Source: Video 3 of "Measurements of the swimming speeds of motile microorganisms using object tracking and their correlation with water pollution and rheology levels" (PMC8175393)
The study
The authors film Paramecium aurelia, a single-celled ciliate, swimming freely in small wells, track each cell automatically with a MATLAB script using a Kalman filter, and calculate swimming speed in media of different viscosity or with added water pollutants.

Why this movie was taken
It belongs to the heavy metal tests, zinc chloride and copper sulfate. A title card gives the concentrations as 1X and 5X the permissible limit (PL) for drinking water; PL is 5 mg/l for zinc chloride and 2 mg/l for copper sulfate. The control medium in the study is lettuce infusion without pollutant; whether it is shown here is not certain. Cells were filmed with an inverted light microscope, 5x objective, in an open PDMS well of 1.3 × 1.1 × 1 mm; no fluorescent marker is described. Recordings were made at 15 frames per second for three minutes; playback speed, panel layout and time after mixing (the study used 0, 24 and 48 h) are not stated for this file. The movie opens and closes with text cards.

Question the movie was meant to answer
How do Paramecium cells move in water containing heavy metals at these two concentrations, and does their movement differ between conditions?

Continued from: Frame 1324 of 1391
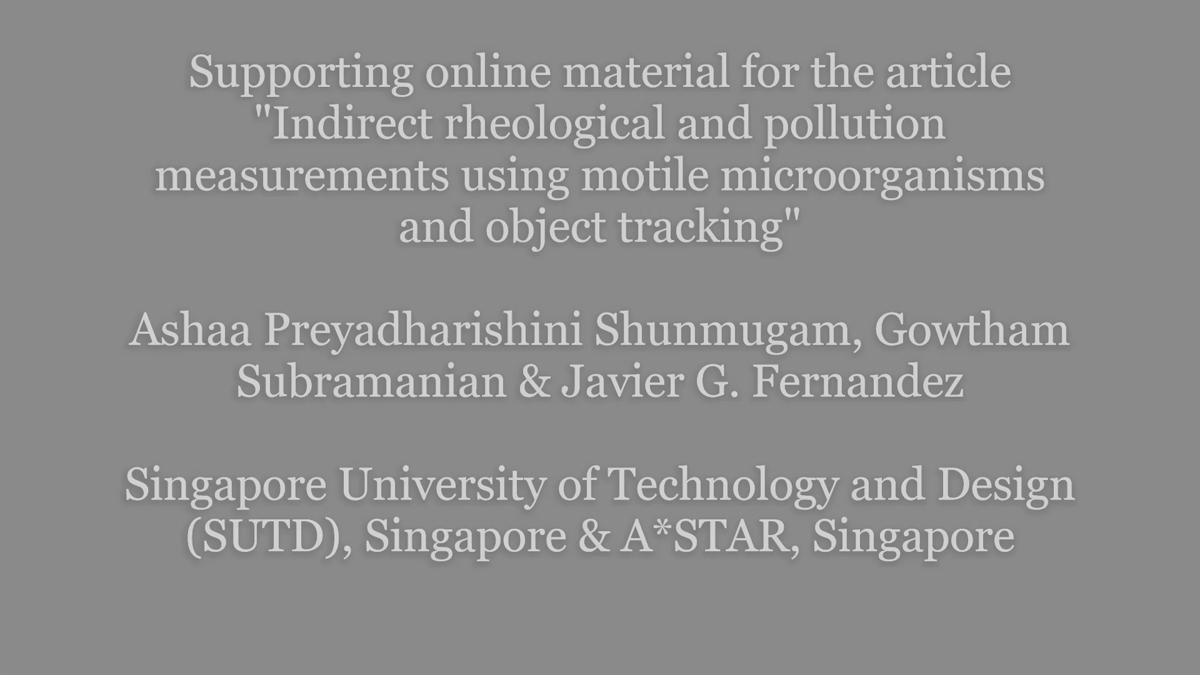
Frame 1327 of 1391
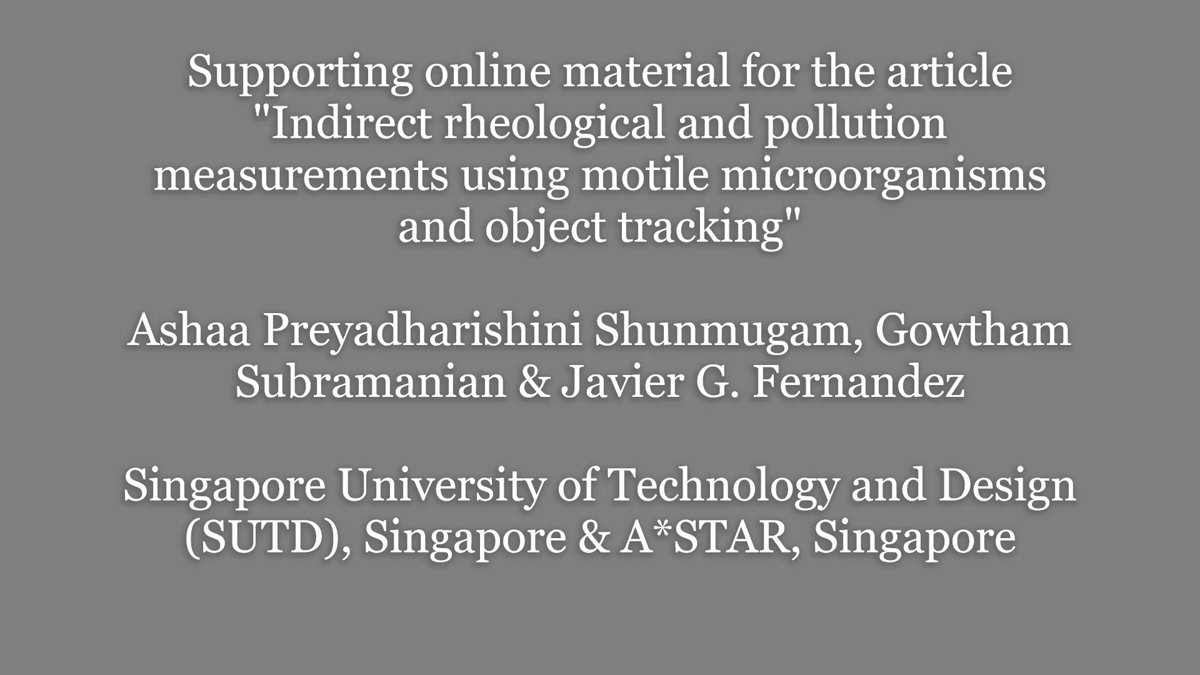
No ciliate is in view, and the closing card has only finished sharpening, so this interval adds no evidence about swimming in zinc or copper. The contrast between the 1X and 5X swimmers still rests on one tracked cell per condition.

One point helps in reading that contrast: cells need both metals in trace amounts. From other work, zinc stabilises many proteins and copper serves mitochondrial cytochrome oxidase, so cells control uptake, binding and export of both. Harm is therefore expected mainly once supply outruns that control, which could produce a threshold between doses instead of a proportional decline. Directed travel at 1X and poor headway at 5X would fit such a threshold, but this is a guess, because two doses without an untreated baseline cannot show the shape of a response.

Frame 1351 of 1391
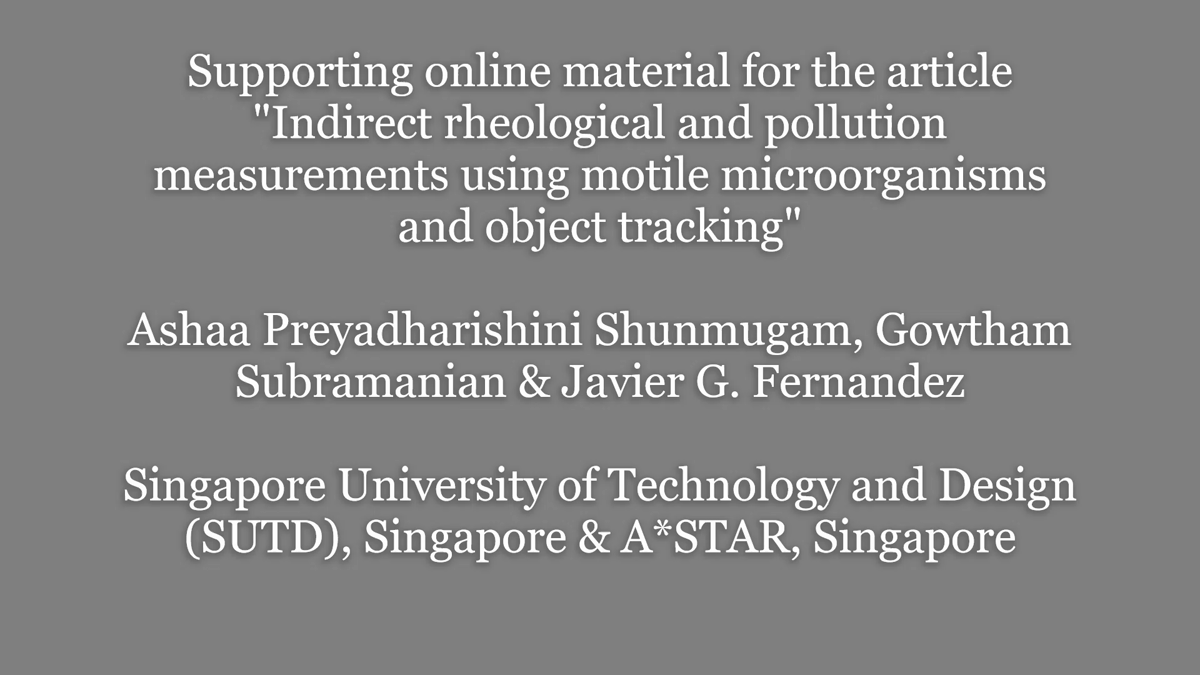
No ciliate is in view and the closing card is unchanged, so this interval adds nothing about swimming in zinc or copper. The fate of the slow copper 5X cell remains unknown, and the comparison still rests on one tracked swimmer per condition.

If the metals did cause the poor headway at 5X, the metal ions are more likely to be responsible than the chloride or sulfate added with them. Even at 5X, these anions would reach only a few hundred micromolar or less, probably too little to matter osmotically. From other work, though, Paramecium's membrane potential and ciliary beat respond to the balance of external cations such as potassium and calcium. A matched infusion without metal would therefore be needed to separate a metal effect from differences in the medium.

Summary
A ciliate swims by beating thousands of dynein-driven cilia, powered by ATP; from other work, membrane voltage and ciliary calcium set beat direction and balance. At this scale, speed follows ciliary output almost instantly.

In zinc 1X (frames 91–379), one swimmer about 57 µm long slid along the top wall and an inclusion, then crossed open water on a shallow helix, gaining about 160 µm per turn. In zinc 5X (391–691), the one identifiable swimmer circled end-first within a loop about 40 µm across, then pivoted. In copper 1X (697–991), a cell crossed about 0.88 mm on a similar helix, about 170 µm per turn, followed the bottom wall and vanished at the far side. In copper 5X (1000–1294), a plump granular cell crept about 125 µm, then 80 µm, while its axis swung through 50–57° about every 28 movie frames, gaining only about 20 µm per turn.

No tracked cell visibly died, lysed or backed up, though brief reversals could be missed. Both 5X cells stayed active but made poor headway, which fits a changed direction or balance of ciliary beating better than paralysis.

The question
Partly answered. The tracked cells moved differently: directed travel over many body lengths in zinc 1X (frames 91–379) and copper 1X (697–991), tight circling and pivoting in zinc 5X (391–691), and a crawl at about one-seventh the copper 1X pace in copper 5X (1000–1294). The gain per helical turn fell about eightfold between the two copper clips, whatever the playback speed. This direction fits metal impairing movement at the higher dose. However, each condition rests on one tracked swimmer, no untreated control appears, and exposure time and playback speed are unknown. The study's other videos add caution: in its zinc 1X tracking example one cell first turned almost in place before moving off, and in dilute methylcellulose without listed metal some cells also lingered and turned within a small area. Bodies about half the expected length leave their identity as *Paramecium aurelia* uncertain. The movie cannot establish a dose effect or a mechanism.

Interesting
1. The two 5X cells lost headway differently: the zinc cell circled and pivoted (571, 691), while the copper cell kept a turning rhythm as fast as at 1X but with a wide cone and little advance (1171, 1294). The contrast is fairly clear. Intermediate ciliary calcium, which in a model widens the angle, speeds the spin and cuts forward speed (PMC9946239), could explain the copper cell, but that is a guess. Filming ciliary beat direction and recording membrane potential in many cells, before exposure and after washout, could test it.

2. A stalked ciliate on the zinc 1X floc, probably Vorticella, snapped back about 60 µm within a few frames (just after 316) and slowly re-extended, while a second stayed extended. The stalk is visible, so I am fairly confident of the contraction, less of the genus. Twitch rates with and without zinc would show whether metal irritates it.

3. The swimmers were about 44–57 µm long, and the copper 5X cell was much plumper than the others. Swimmers in the study's viscosity video measure nearer 80 µm by the same well scale. They could be underfed or small cells, or another ciliate. Staining nuclei, sequencing a barcode gene and checking calibration would decide.

